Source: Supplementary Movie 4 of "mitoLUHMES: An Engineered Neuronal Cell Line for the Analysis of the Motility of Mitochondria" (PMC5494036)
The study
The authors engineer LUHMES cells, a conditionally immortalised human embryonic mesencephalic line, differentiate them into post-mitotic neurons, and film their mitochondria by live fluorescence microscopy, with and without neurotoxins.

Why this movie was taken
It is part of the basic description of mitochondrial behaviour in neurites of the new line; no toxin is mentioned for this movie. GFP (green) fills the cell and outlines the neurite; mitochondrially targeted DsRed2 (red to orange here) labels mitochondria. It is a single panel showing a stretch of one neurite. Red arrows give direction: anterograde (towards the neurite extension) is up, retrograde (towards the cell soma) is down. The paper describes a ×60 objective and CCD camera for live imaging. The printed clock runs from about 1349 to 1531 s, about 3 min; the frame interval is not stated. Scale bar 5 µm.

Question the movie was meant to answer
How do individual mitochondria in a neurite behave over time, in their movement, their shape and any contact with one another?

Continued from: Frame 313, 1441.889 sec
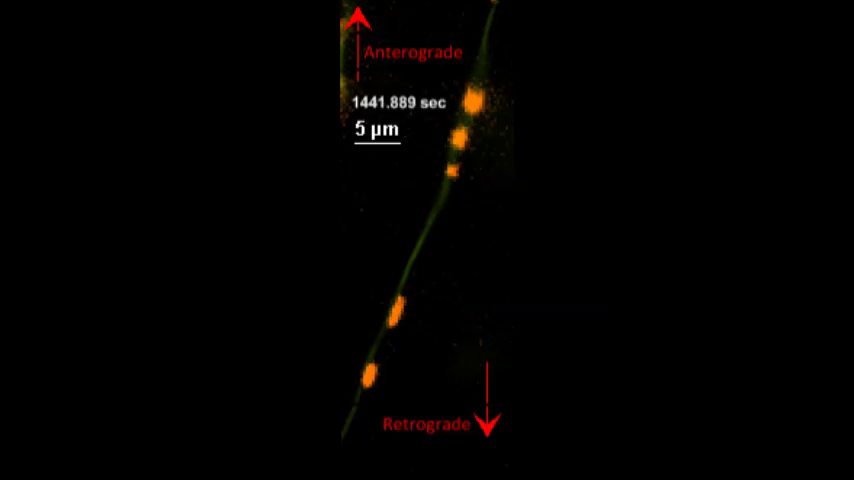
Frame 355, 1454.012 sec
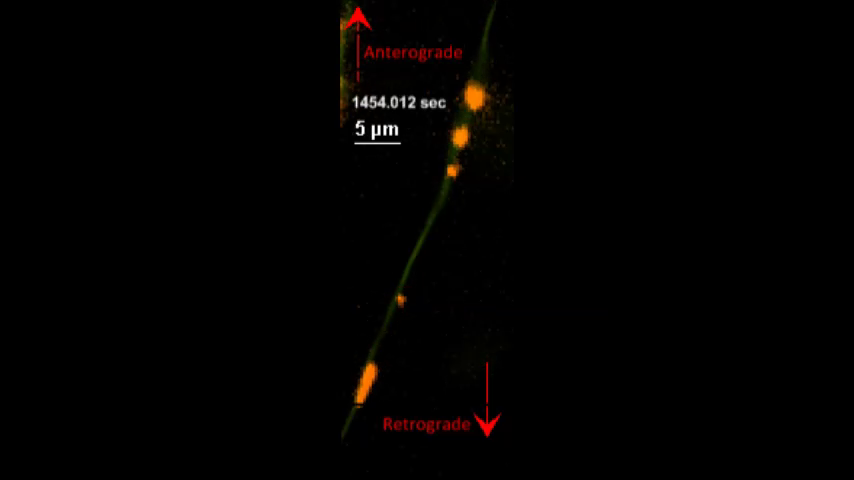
The slender rod has passed the puncta and, still moving toward the soma, met the mitochondrion nearest it. The rod paused until about 1444.5 s. By 1445.3 s a waist separated it from the puncta, which was then left in place within the stretch the rod had covered. That answers the last note's test in favour of a tethered puncta being passed, though brief fusion followed by fission is not excluded. Once clear, the rod ran at about 1.3 µm/s, within the dynein range.

By 1449.7 s it overlapped the soma-side mitochondrion in one body about 3.3 µm long, well short of the two end to end, and stalled until about 1452.4 s. The body has since stretched to about 4.6 µm by extending somaward at roughly 1 µm/s, while its tip-side end moved little. The rod may be emerging beyond its neighbour, or the neighbour may be departing in its place; fusion remains possible.

The leader and the two organelles behind it show only jitter.

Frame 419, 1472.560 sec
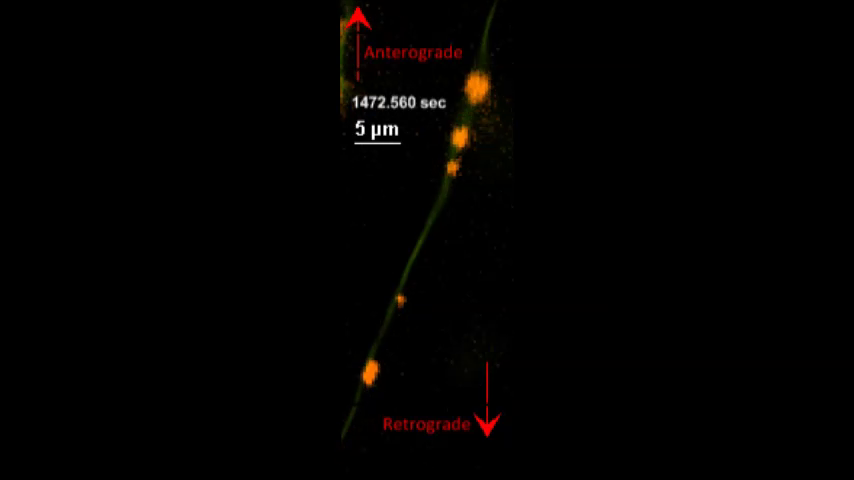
The slender rod has passed the mitochondrion nearest the soma and left this stretch of neurite on a fast retrograde run, so the whole trip, pauses included, fits dynein-driven transport. By 1456.5 s it was more than 4 µm clear of its neighbour, its front having averaged roughly 2 µm/s, fast but plausible for dynein; by 1459.9 s it was out of view. Its later fate is unknown.

The pieces again resemble the original partners: a slender rod just under 3 µm long left, while a stout body of just under 3 µm stayed at the neighbour's site and has since crept only about 0.3 µm tipward. That favours passing over lasting fusion, although exchanged identities or brief fusion followed by fission remain possible.

The leading mitochondrion only jittered until about 1469.8 s, then moved roughly 1.5 µm tipward, at 0.5 µm/s or more. It set off with no mitochondrion touching it, so probably kinesin re-engaged or a tether let go. The small dim organelle behind it has moved about 0.3 µm tipward and lengthened slightly, by 1460 s, at constant DsRed signal, a slow relaxation rather than a run. The puncta and the outermost mitochondrion hold.

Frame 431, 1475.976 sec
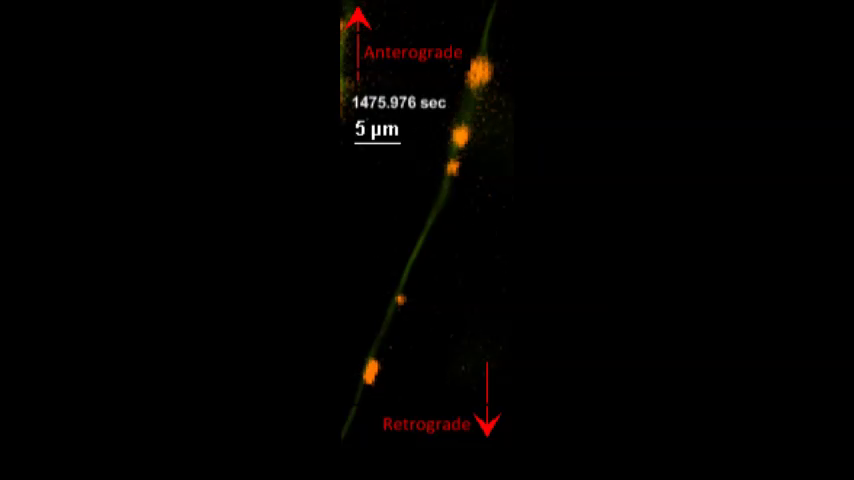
The leading mitochondrion is still making its stop-and-go way toward the tip: it paused, then began another anterograde run. It crept only about 0.2 µm until 1474.3 s, then covered roughly 1.4 µm at a fairly steady 0.8 µm/s through the latest image. This suits renewed kinesin-driven transport better than the slow, back-and-forth drift seen earlier. Its gap from the outermost mitochondrion widened from about 2.5 to 4 µm, with no connecting thread visible, so this start, like the last, needed no contact with another mitochondrion. What restarted it is not visible; motor re-engagement, loss of an anchor or a local calcium change affecting Miro are all possible.

Its signal is broader and softer than its neighbours', probably partly from defocus, so I would not read this as swelling. The four other mitochondria hold their places, which again shows that movement is controlled organelle by organelle rather than by a shift of the whole neurite.

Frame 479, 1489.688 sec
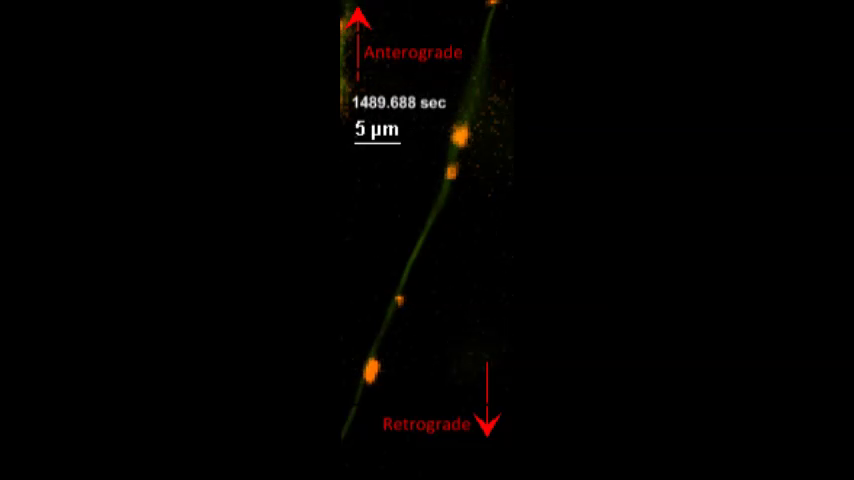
The leading mitochondrion has made its longest anterograde excursion yet and is now leaving this stretch of neurite toward the tip. It covered roughly 8 µm, but not steadily: it jumped about 1.5 µm in the first second, nearly stalled between 1477.9 and 1479.6 s (about 0.2 µm/s), ran at 0.8 µm/s until 1483 s, then slowed to about 0.5 µm/s. It never turned back, so this fits persistent kinesin-driven transport made of short runs and brief pauses, as tracked mitochondria in zebrafish axons also move (PMC6579510). No other mitochondrion was visible in its path, so an unobstructed track may have helped, although it still slowed without contact.

As it entered the thin distal neurite, its signal became sharper and little more than half as wide, around 1 µm. That supports the earlier reading of defocus rather than swelling in the broadened part, though the mitochondrion may also conform to the narrower process.

The small dim organelle moved about 0.6 µm toward the soma around 1487-1489 s, perhaps a brief dynein step or slack in a tether. The outermost mitochondrion, the puncta and the one nearest the soma hold, so the traveller has left most of its earlier contacts behind as separate organelles.

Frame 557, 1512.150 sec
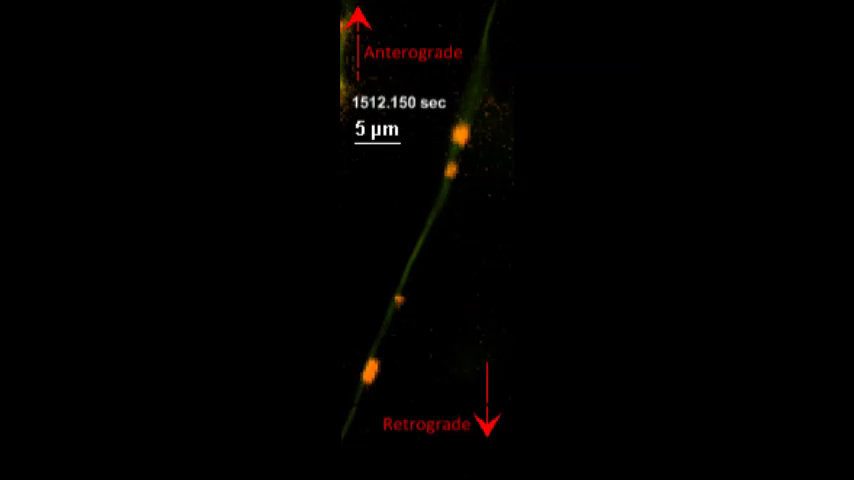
With both travellers gone, this stretch of neurite has settled into a quiet state. The leading mitochondrion had left toward the tip by about 1490.6 s, and none entered from either end in the images that followed, through more than 20 s. The original five are now four, because the slender rod left retrogradely while the traveller only passed through.

The mitochondrion nearest the soma, the puncta and the outermost one hold their places and shapes. The small dim organelle regained about 0.2-0.3 µm toward the tip by 1494.1 s, less than half of its last retrograde slip, and has stayed there. It did not go on toward the soma, so that slip was not the start of a sustained dynein run; slack in a tether or a single short motor step would fit.

Such stillness fits anchored mitochondria, which in other neurons are often held by syntaphilin or actin, though disengaged motors would look the same. It does not suggest a general transport failure: the traveller was still moving at the start, and these four had made no long runs before.

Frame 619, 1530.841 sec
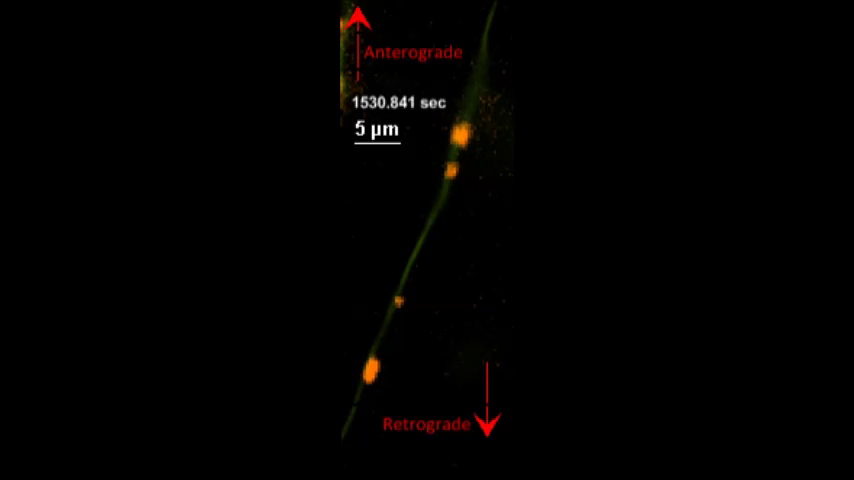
This stretch of neurite stays quiet to the end of the movie: the four remaining mitochondria keep their places and shapes, and none enters from either end. At the speeds seen earlier, a mitochondrion would need more than 20 s to cross these roughly 50 µm, so one is unlikely to have slipped through unseen. The small dim organelle's flicker is no greater than image noise, so it shows no fission or change in shape.

The mitochondrion nearest the soma, which wandered back and forth over about 2 µm before the rod passed it, has since only crept about 0.5 µm tipward and then stopped, almost exactly where it began. It may be held more firmly now, or the rod and resident may have exchanged places.

Over these three minutes, a few mitochondria made stop-and-go runs past mostly stationary neighbours. Every resolved meeting ended in separation, and none gave lasting fusion. Brief fusion remains possible, because a shared matrix label cannot report content exchange.

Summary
In this neurite, a few mitochondria travel past mostly stationary ones. In axons of other neurons, kinesin drives anterograde runs, dynein drives retrograde runs and anchors hold residents; this movie labels none of these proteins and does not identify the neurite as an axon.

One mitochondrion entered from the soma side at about 1358 s and moved in stop-and-go runs, mostly at 0.5-1 µm/s. It met the soma-side resident (about 1365-1379 s), the puncta (1383-1391 s), the slender rod (about 1393-1410 s), the soma-side member of the distal pair (about 1412-1429 s) and the outermost mitochondrion (1424-1435 s), separating each time. It paused and wobbled until about 1470 s, then ran tipward and was gone by about 1491 s.

The rod hopped about 1 µm somaward, untouched, at 1370 s. It later shifted about 2.4 µm tipward with the traveller, returned by 1413 s, and began a retrograde run at about 1436 s. It passed the puncta and the soma-side resident, reaching 2 µm/s or more, and was gone by 1460 s. Four mitochondria then remained nearly still to 1531 s.

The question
The movie answers this partly. Movement is clear: individual mitochondria run, pause, reverse or stay put independently, as seen between 1349, 1431, 1454 and 1531 s. Several pauses came at meetings, as in zebrafish axons, where a stationary neighbour makes a moving mitochondrion more likely to pause (PMC6579510); others came without contact.

Contact is also clear. Bodies merge optically, as at 1403, 1431 and 1454 s, and later separate, so no resolved meeting ended in lasting fusion. Joint bodies lasted about 7-17 s.

Shape is less certain. After each parting, the partner left behind kept about its earlier DsRed total (within roughly 10%), and the rod, puncta and resident kept their lengths, so most lengthening and shortening fits overlap. Waists at about 1377 and 1433 s were brief and could be passing organelles or fission after brief fusion. In the authors' fission movie of the same line, a thin extension stays drawn out for about 50 s before a piece leaves; nothing like it appears here. Still, one shared and largely saturated matrix label cannot show membrane joining, content exchange or which partner left.

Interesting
1. Three partners slipped back toward the soma soon after parting from the traveller: the resident by about 1.2 µm (1381-1382.5 s), the rod by 2.4 µm (1411-1413 s) and the soma-side member of the distal pair by about 1.5 µm (1430.5-1432 s). The puncta and the outermost mitochondrion did not. The resident and rod had first been shifted tipward during contact. This suggests docking and towing against elastic tethers, but short dynein bursts, or brief fusion before release, would also fit. I am sure of the slips, not of the link. Photoactivating one partner's matrix would test mixing; inhibiting dynein or disrupting tethers would test recoil.

2. The soma-side resident wandered over about 2 µm, yet ended within about 0.1 µm of its starting site, and the puncta kept its place after two passages. Preferred anchoring sites are plausible, with moderate confidence, although partners could have exchanged identities. Photolabelling residents and depleting syntaphilin or disrupting actin would test this.

3. The soma-side member of the distal pair ended shorter and about 1 µm farther somaward than at the start. It had already spread and shifted by a few tenths of a micrometre before the traveller touched it, and its total DsRed was nearly the same just before and after contact. Displacement and reshaping of the same organelle are therefore likelier than replacement by a pinched-off fragment, though not proven. Photolabelling it beforehand, plus imaging Drp1, would discriminate.

